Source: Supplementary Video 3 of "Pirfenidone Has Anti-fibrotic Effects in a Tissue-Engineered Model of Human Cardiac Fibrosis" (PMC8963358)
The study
The authors build a 3D in vitro model of human cardiac fibrosis by embedding human iPS cell-derived cardiomyocytes and human fetal cardiac fibroblasts in a light-crosslinked gelatin methacryloyl (GelMA) hydrogel, and use it to test an anti-fibrotic drug.

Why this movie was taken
It is part of the set-up of the model, in which cell density (10, 28 or 50 million cells/mL) and the cardiomyocyte-to-fibroblast ratio were varied. This construct has 28 million cells/mL, 70% cardiomyocytes and 30% fibroblasts in 7.5% GelMA, filmed at day 6 after fabrication. No TGF-β1 or drug: treatments began on day 7. Single panel, greyscale, apparently transmitted light; no fluorescent marker is mentioned. The cell-laden construct should be the textured area, with plain medium beyond its edge (our reading; not labelled). Frame interval, playback speed and scale are not given.

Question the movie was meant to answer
Do the cells in this construct contract, and if so, how do movements in different parts of it relate in time?

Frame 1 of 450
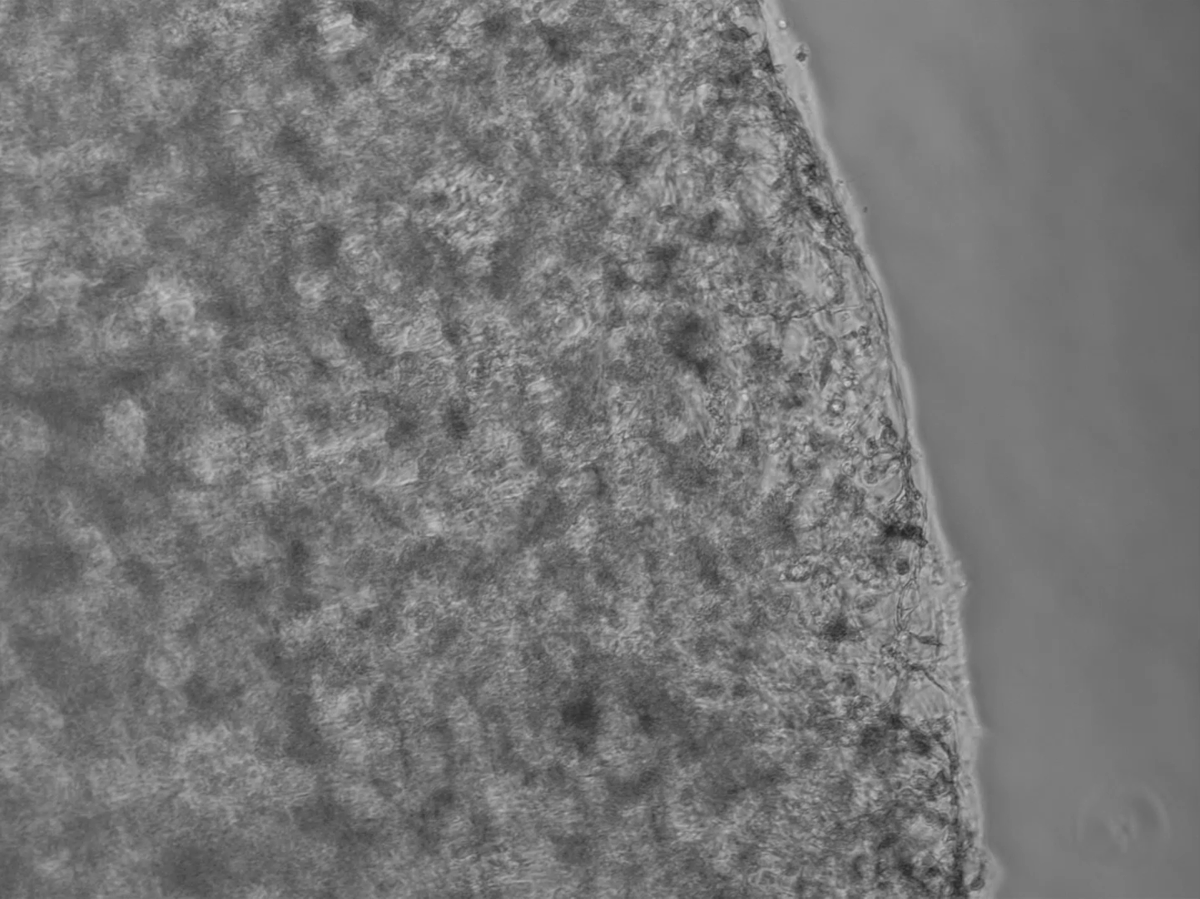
This construct is a small piece of engineered heart tissue: iPS-derived cardiomyocytes and fetal cardiac fibroblasts share a GelMA gel whose gelatin chains they can grip through integrins and slowly degrade. iPS-derived cardiomyocytes typically fire spontaneously; each action potential admits calcium, which releases more from the sarcoplasmic reticulum and makes the sarcomeres shorten. Where cardiomyocytes touch, gap junctions can pass the excitation on, so scattered beaters can become one syncytium. Fibroblasts do not beat, but they spread, pull steadily and remodel the gel, and may help or hinder that coupling.

By day 6 the cells fill the gel densely, so the interior is a thick, light-scattering mass in which single cells cannot be resolved. At the thinner-looking margin, rounded cells lie among elongated, branched ones whose processes meet in a network along the gel border. Those spread cells are probably fibroblasts, though shape alone cannot identify them, and their spreading suggests they have adhered to and opened up the matrix.

One still frame cannot show whether the tissue is relaxed or mid-beat. The test is whether regions shorten repeatedly, and together or separately. Shared timing would fit electrical coupling, but a beating patch can also drag passive neighbours through the elastic gel.

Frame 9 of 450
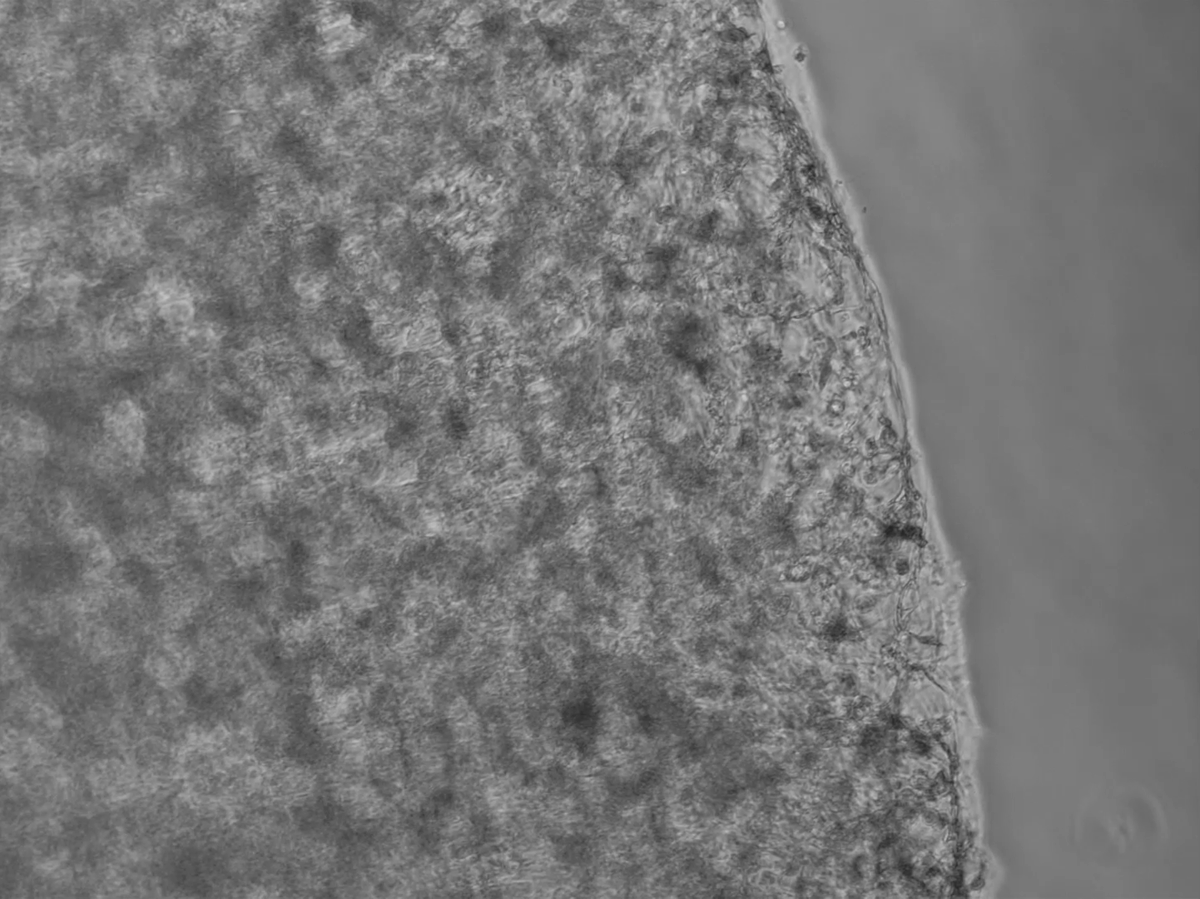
The tissue holds still over these few frames: no region visibly shortens, and the margin keeps its outline while the cell network along it stays in place. The slight texture differences just inside the border are too small to count as a beat, so they say nothing yet about coupling between regions.

This fits cardiomyocytes in the resting phase between spontaneous beats. In such cells, calcium has by then been pumped back into the sarcoplasmic reticulum or out of the cell, and the sarcomeres are relaxed while the membrane potential drifts toward the next firing. Other readings remain open: the cells here may not be beating, or their pull may be too weak to deform the gel and the fibroblast-rich mixture around them. The frame interval is unknown, so this stillness could cover only a fraction of one cycle. It does offer a provisional resting shape against which later shortening can be judged.

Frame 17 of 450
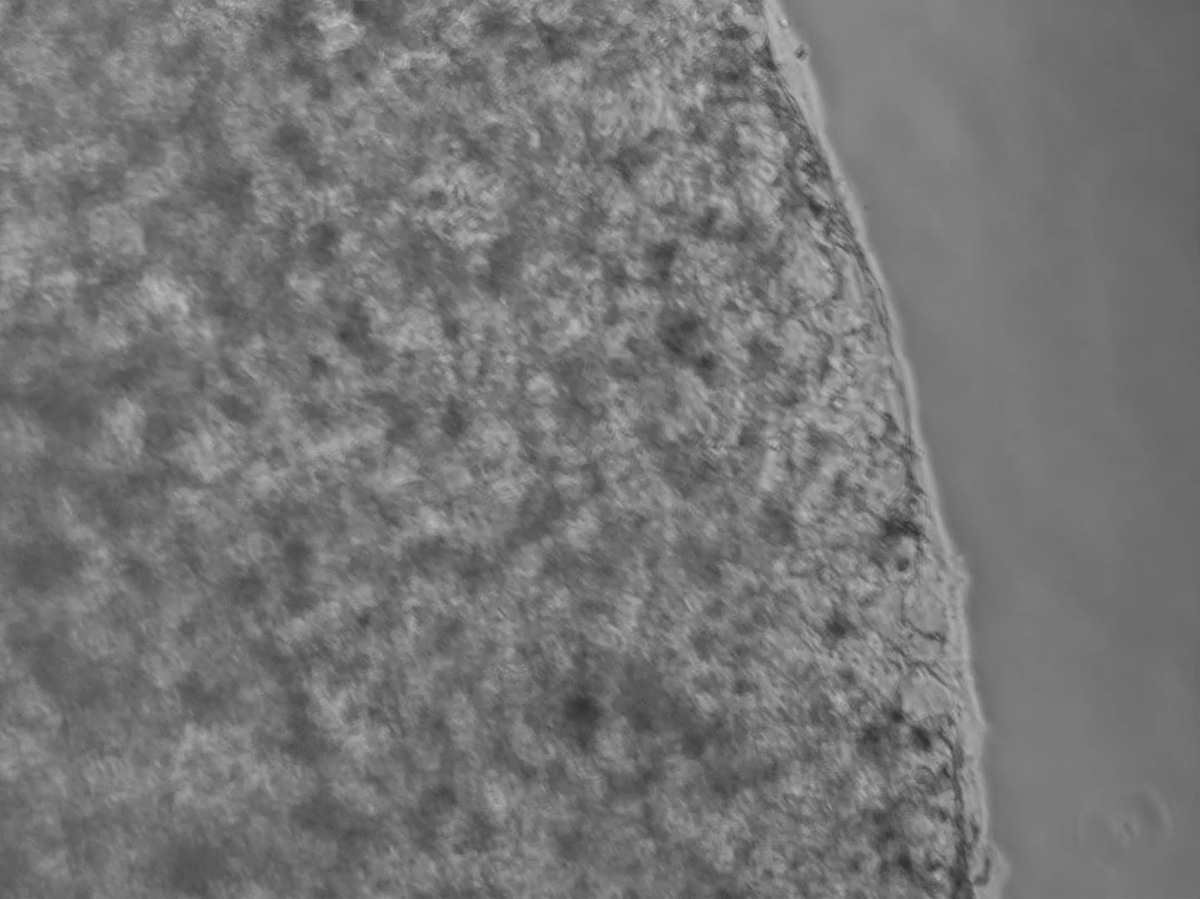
The tissue begins to deform. From about frame 11, cells near the lower margin slide along the gel border by about a third of a rounded cell's width and edge slightly outward, while the upper interior draws away from the medium by a little less. The field between them widens by about 0.4%, so the visible region is being stretched across its width rather than shortened.

A shift of the dish or stage would carry all regions alike, so tissue strain, with a slight rotation, explains this better. Cardiomyocytes could be shortening deeper in the gel or outside the view, pulling this softer or less active part through the shared matrix.

Fine texture also softens everywhere at once, abruptly between two images. Cells and water-filled gel keep nearly constant volume, so a contraction could lift cells out of the focal plane; but loss of even the finest grain across the whole piece is probably partly video compression. That softening is therefore not evidence of synchronised excitation. If this is a beat, the cells should return to their resting shape, and do so again rhythmically.

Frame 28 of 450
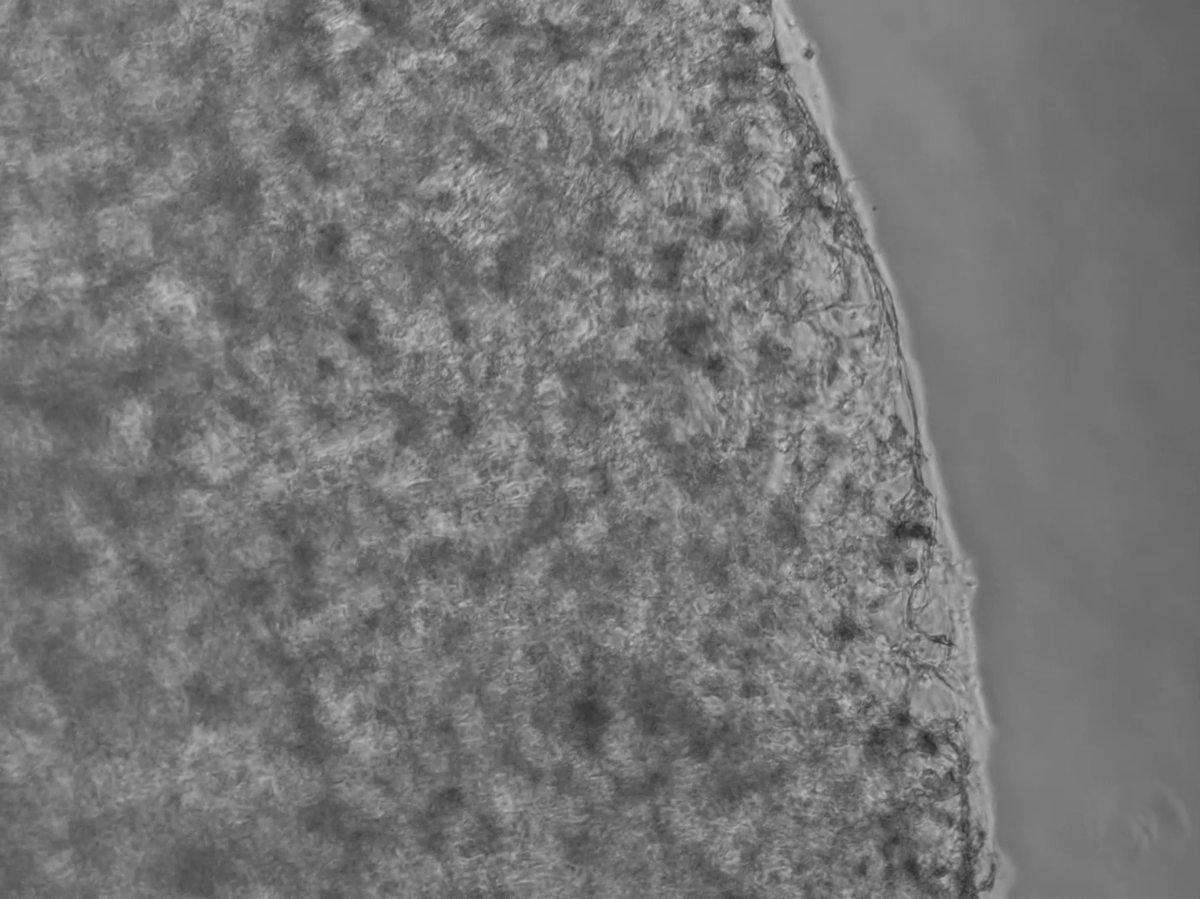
The construct swings outward toward the medium, mostly in one image step between frames 21 and 24, then holds near its furthest position. Relative to the resting shape, cells along the margin end about two thirds of a rounded cell's width outward and cells far inside only about a third to a half of that. The visible tissue is therefore stretched by about 0.5% across its width as well as carried along.

This could be the main stroke of a beat, yet the tissue in view lengthens rather than shortens. Contracting cardiomyocytes outside the view or at another depth could squeeze or pull this free margin outward. Some definition returns at the same time. A single swing cannot identify the driver, so repetition remains decisive.

Thin processes run parallel to the gel border, and others branch inward between rounded cells. Spread cells, probably fibroblasts, may be lining up there because a free surface leaves tension mainly along the edge. Such a band could stiffen the margin and transmit pull, but its presence does not show electrical coupling.

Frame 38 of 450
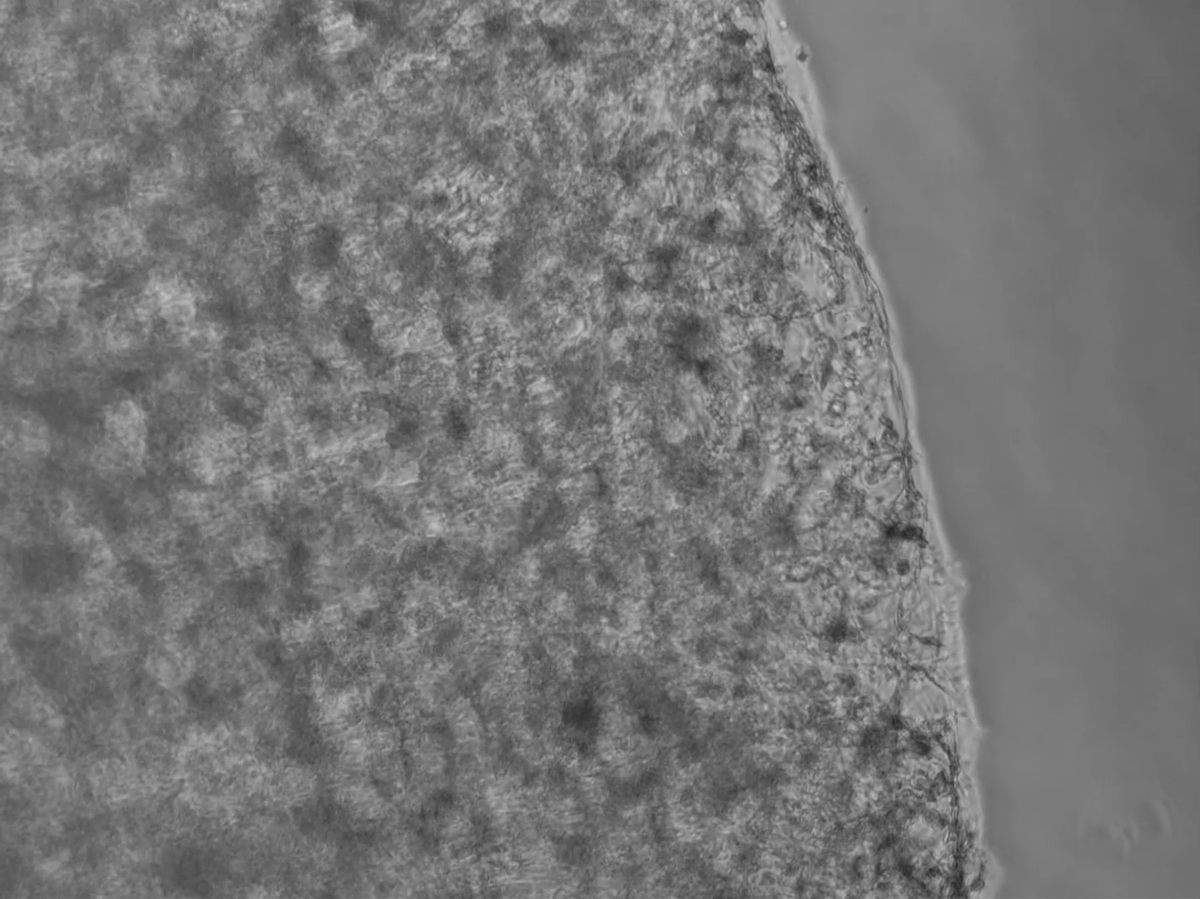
The tissue now recoils away from the medium almost to its starting position, slowly at first and faster toward the end. The margin travels about two thirds of a rounded cell's width and cells far inside roughly half as far, and the stretch across the field disappears. A small body on the clear gel rim moves with the margin, while a body drifting free in the medium swings about twice as far, as fluid pushed by the tissue would carry it. A moving dish or stage would shift all of them alike, so this is tissue movement. One excursion and return fits a contraction followed by elastic recoil, though one reversal is not yet a rhythm.

The margin's depth view also changes: rounded cells just inside the border become distinct, probably because a different layer comes into focus. They lie close to the spread, branched cells, so the two shapes share one niche. In GelMA generally, the mesh is much finer than a cell, and spreading needs the gelatin cut by proteases, which fibroblasts secrete readily. The rounded cells may therefore be cardiomyocytes still confined by gel, or fibroblasts that have not spread, and confinement could limit the contacts that carry excitation.

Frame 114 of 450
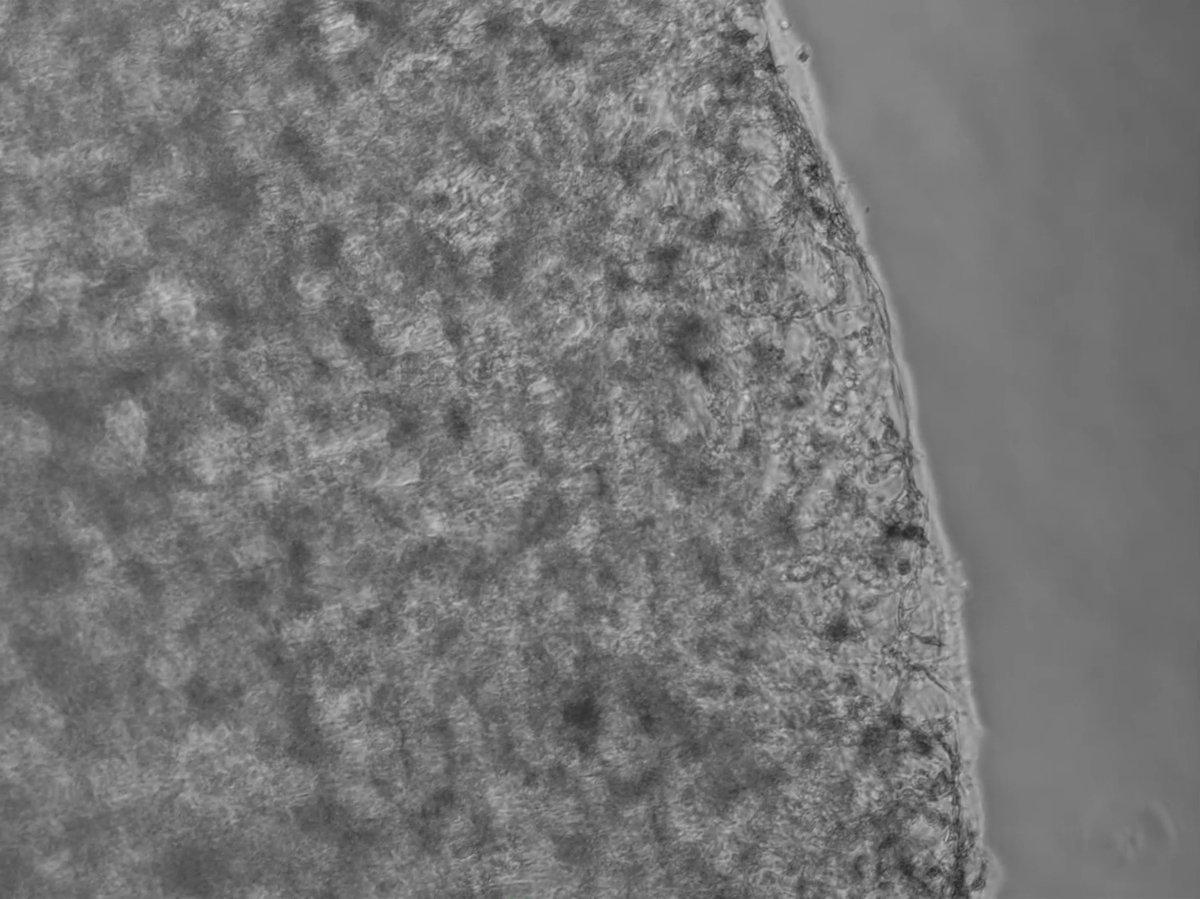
The tissue is beating: over this stretch it makes two further full excursions toward the medium, furthest out near frames 64 and 101, and returns each time to its earlier shape. Each carries the margin about two thirds of a rounded cell's width, as the first did, and changes which cells inside the border are in focus.

A recurring, reversible swing of the same size is what spontaneous cardiomyocyte firing should produce. Cardiomyocytes shorten as calcium rises; once calcium is cleared, the stretched and compressed gel recoils elastically. Crosslinked GelMA and the fibroblasts' steady tension would both oppose shortening and help set the amplitude.

Before the main outward stroke, the lower margin slides along the border while the upper interior first draws away from the medium, so the regions share one rhythm without moving identically. The branched cells, rounded cells and gel border return to the same arrangement, with no visible net compaction. A common elastic gel could impose this shared rhythm without electrical coupling.

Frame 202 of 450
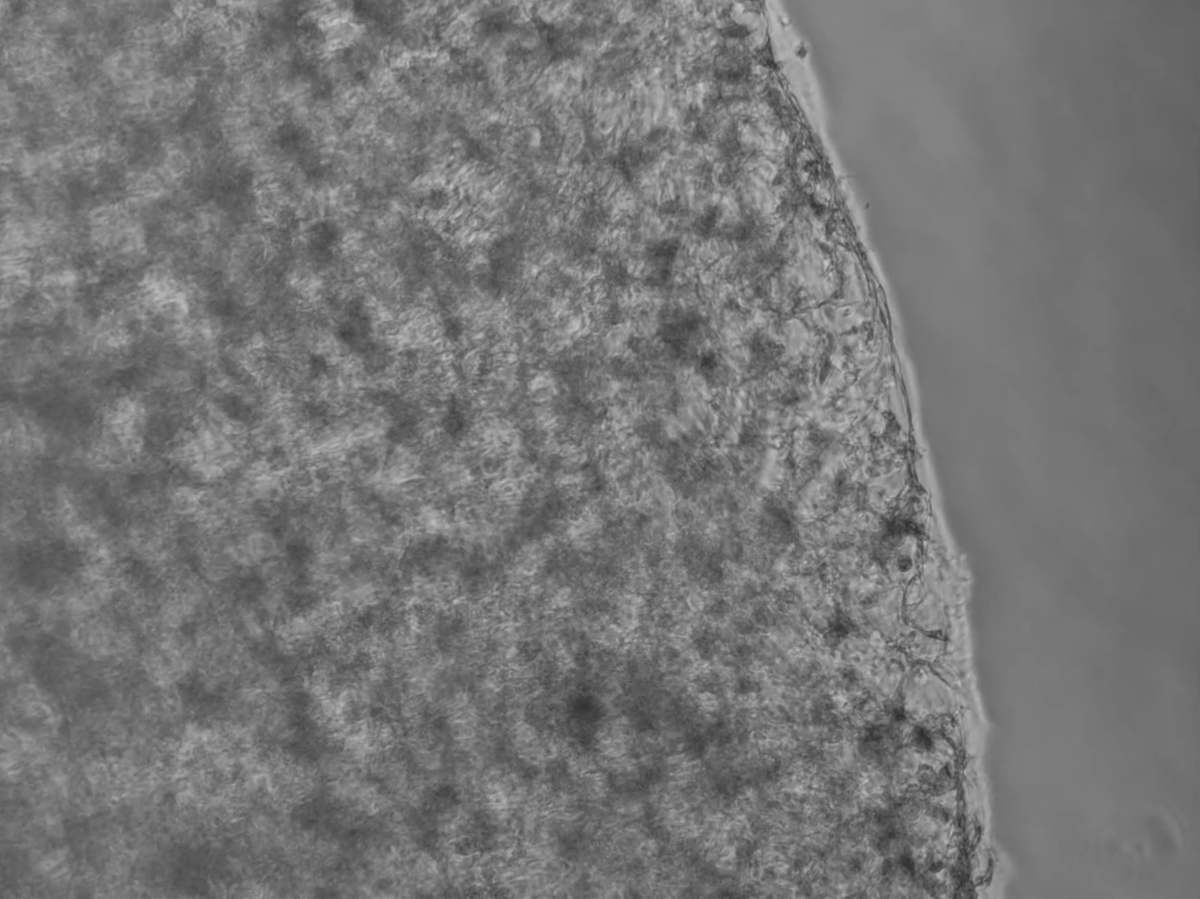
The construct beats repeatedly and keeps the same architecture, with no lasting compaction. Two more excursions, furthest out near frames 138 and 175, are complete, and the current view catches the start of the next. Cells inside the margin change focus over roughly ten frames, recover over a little longer, then stay settled for about a third of the cycle. The rounded cell near the gel border disappears and reappears while fine processes beside it come into view, so different cell layers pass through focus.

In this early phase the lower margin has already moved along the border and outward, a deeper cell cluster has followed it less, and the upper interior has drawn away from the medium. That difference requires real deformation rather than stage drift.

The repeated strokes suggest calcium-triggered contraction, probably paced by spontaneous cardiomyocytes, followed by calcium removal and elastic recoil. Margin and interior keep one rhythm although they do not move in exact step; gap-junction coupling and passive pull through the gel remain indistinguishable.

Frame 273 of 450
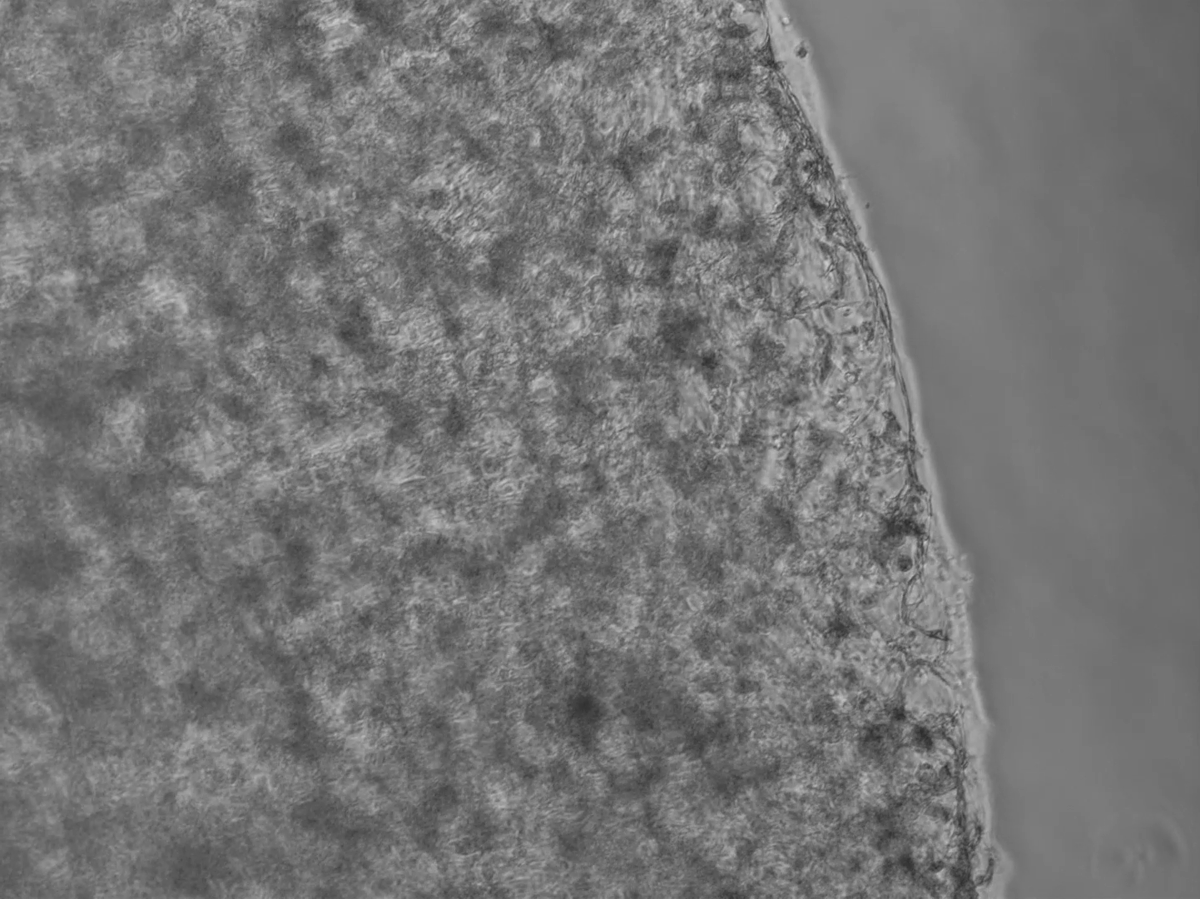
The construct is still beating with much the same form, and its cell arrangement has not visibly changed. Two more excursions, furthest out near frames 209 and 246, are followed by a return in which the rounded cell inside the border is distinct again. The cells then leave this resting focus, reaching nearly the same early-stroke state as in the previous view. The border and branched network are displaced in each beat but return to their places, so there is no visible compaction.

Such repeatability suggests that spontaneous cardiomyocytes are firing steadily and releasing similar amounts of calcium each time, while the strained gel restores the resting shape. Steady fibroblast tension may set that shape, but it would not produce the rhythm.

The margin ends each outward stroke furthest from rest, but this need not be where beats start: the free edge is less constrained. The lower margin heads outward while the upper interior is still moving away from the medium, a lead of about one image step. This offset could come from conduction or from elastic pull, so shared excitation and mechanical dragging both remain possible.

